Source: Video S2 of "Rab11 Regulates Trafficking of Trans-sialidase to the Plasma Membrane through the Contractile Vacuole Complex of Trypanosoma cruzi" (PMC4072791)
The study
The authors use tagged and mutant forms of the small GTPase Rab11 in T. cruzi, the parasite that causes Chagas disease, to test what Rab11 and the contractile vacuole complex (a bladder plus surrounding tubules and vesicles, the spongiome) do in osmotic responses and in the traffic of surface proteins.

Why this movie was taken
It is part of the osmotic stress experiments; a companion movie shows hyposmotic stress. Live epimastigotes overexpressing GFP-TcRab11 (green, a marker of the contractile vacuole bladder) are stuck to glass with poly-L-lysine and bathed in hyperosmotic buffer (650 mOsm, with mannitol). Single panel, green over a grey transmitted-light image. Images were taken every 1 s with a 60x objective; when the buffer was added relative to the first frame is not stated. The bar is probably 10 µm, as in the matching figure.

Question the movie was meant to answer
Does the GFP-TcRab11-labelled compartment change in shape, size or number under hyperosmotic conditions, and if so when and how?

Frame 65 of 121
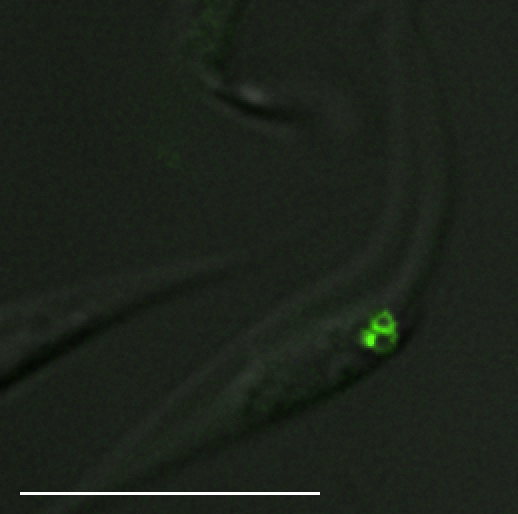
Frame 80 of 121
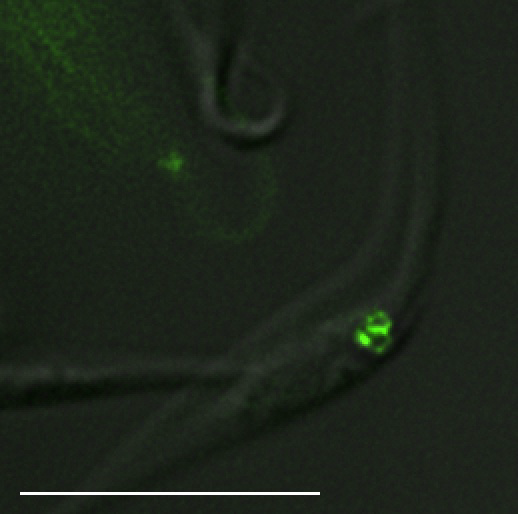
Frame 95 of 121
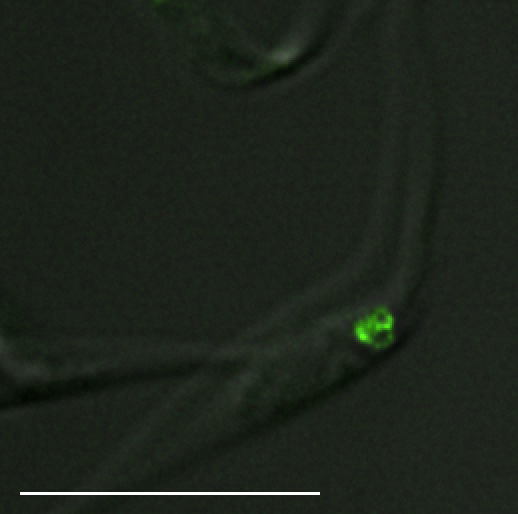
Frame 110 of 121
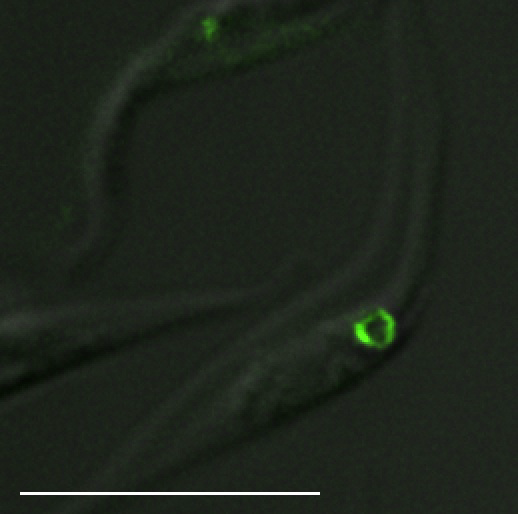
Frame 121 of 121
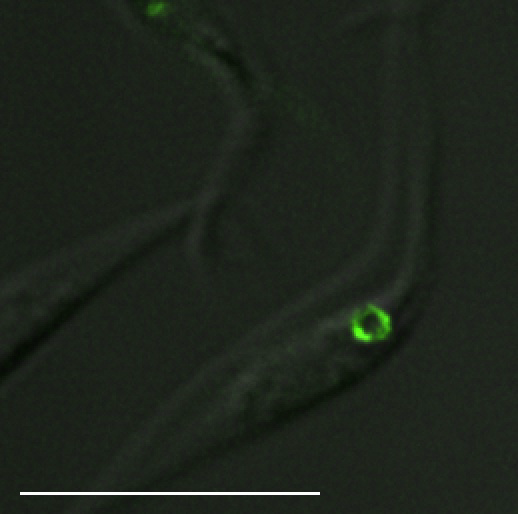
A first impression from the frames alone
Two vacuole chambers become one: the partition moves before it fades, leaving a larger single bladder in hyperosmotic buffer. GFP-TcRab11 outlines two lumens up to about frame 99. The partition is then displaced and tilted (frames 100-104) and fades, and by about frame 109 one ring surrounds one wide lumen, which lasts to frame 121. The cell body and flagellar base hardly move, so cell roll explains it poorly. By established knowledge, water should leave the cell in 650 mOsm buffer, so a larger bladder is not the simple expectation. I infer homotypic fusion of neighbouring vacuoles, or the opening of one folded bladder. If it is fusion, the bladder may be assembled from separate vacuoles, not only fed by the spongiome. A focus change hiding the partition is the main alternative, and one stressed cell cannot show that osmolarity caused the event.

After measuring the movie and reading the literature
Two vacuole compartments merge into one ring
In one parasite in concentrated (high-osmolarity) buffer, the two visible compartments of its water-handling vacuole turn into a single one over about ten seconds, an event the authors already described and pictured.

What cannot be tested comes first: no z-stack, lumen dye or isosmotic movie exists here, so membrane fusion and osmotic cause are both unproved. The claim concerns one event in one cell.

The contractile vacuole of T. cruzi is a bladder fed by surrounding tubules. GFP-TcRab11 outlines its walls in an epimastigote bathed in 650 mOsm buffer. Up to frame 99 a bright partition separates a round upper lumen from a dimmer lower one. Its intensity, 132±16 in frames 80-99, drops to 74 at frame 100 and never exceeds 78 again; two earlier large drops recovered within five frames. A thinner septum appears nearer the lower wall in frames 102-105, the middle is clear by 109-111, and one ring lasts to the end. None of 78 earlier frames resembles the final ring more than the two-chamber image; all 19 frames from 103 do.

Focus is the main technical worry. Excursions near frames 56-64 do not produce the ring, and blurring the two-chamber image does not either. Blur is not a new optical section, however, so a lasting tilt is weakened, not excluded. The 99-100 change is not unusually large among frame-to-frame changes; what is unusual is that it does not reverse.

The size claim needs correction. The lumen widens because the partition goes; the outer envelope is about the same before and after (1391±38 and 1398±25 px) with a 7% transient. One threshold gives a larger rise of 17%. The apparent conflict with osmotic shrinkage is therefore weak. The envelope grew slowly earlier.

Coalescence of neighbouring compartments is my best explanation (about 60%, inferred). Unfolding of one continuous bladder, emptying or displacement of the lower chamber, and a focus effect remain. The hyposmotic movie shows several chambers but no clean, lasting merge: 0 of 1.

The paper already reports this. Its text says the spot enlarges and fuses with other vacuoles. Figure 3D pictures this cell; its Times 2-5 match frames 55, 100, 103 and 110 by eye, two compartments to one ring. The printed one-second spacing therefore cannot be literal. Figure S1C shows dilated spongiome compartments beside the bladder, under hyposmotic stress. Later tomography describes bladder growth by spongiome fusion and unfolding. Only the timing and nearly constant envelope are added here, so interest is low.

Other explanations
(1) Opening or unfolding of one already continuous, folded bladder, about 15%: fits the nearly constant envelope and sliding partition; PMC11287019 favours shape change plus fusion for bladder growth; not separable without 3D or a lumen dye. (2) Upper chamber grows while the lower empties or is displaced out of plane, about 15%: partition moves towards the lower wall, lower rim moves in from 17-18 to about 11-15 px, hull falls after 110. (3) Lasting focus shift or cell roll hiding the partition, about 10%: bladder position jitters 2-7 px and focus does change near frames 56-64, but in 0 of those frames does the image match the final ring better, and simple blur fails. Blur does not model a different optical section, so this is weakened, not excluded. (4) Bleaching, splice or display scaling: rejected for frames 99-110; total signal is steady and one wall brightens as the partition goes.

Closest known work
Nearest: PMC4072791 (source; opened, text and Figs 1, 3, S1): same cell, same event, same fusion reading. Left as new: only the timing, the sliding septum and the envelope measurement, from one event. PMC11287019 (opened, passages): T. cruzi bladder grows by fusion with spongiome tubules and vesicles plus unfolding; cites vacuoles of Amoeba and Chlamydomonas that fragment and coalesce again; tomography under iso- and hypo-osmotic conditions, not live merging at 650 mOsm. PMC3060929 (opened, passages): Rab11 on the bladder, VAMP1 mainly there; cites acidocalcisome fusion with the vacuole under osmotic challenge; no live chamber merging in the passages read.

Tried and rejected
Automatic lumen counting by h-minima failed: 0-1 lumens where two are plainly visible; not used. Filled-hole area unreliable because the rim is broken. Frame-to-frame change size does not single out frames 99-100, so it is not used as evidence for the event. Splice, bleaching and display change near frames 99-110 not found; the display change at frame 11 is far earlier. A check failed on a missing module.

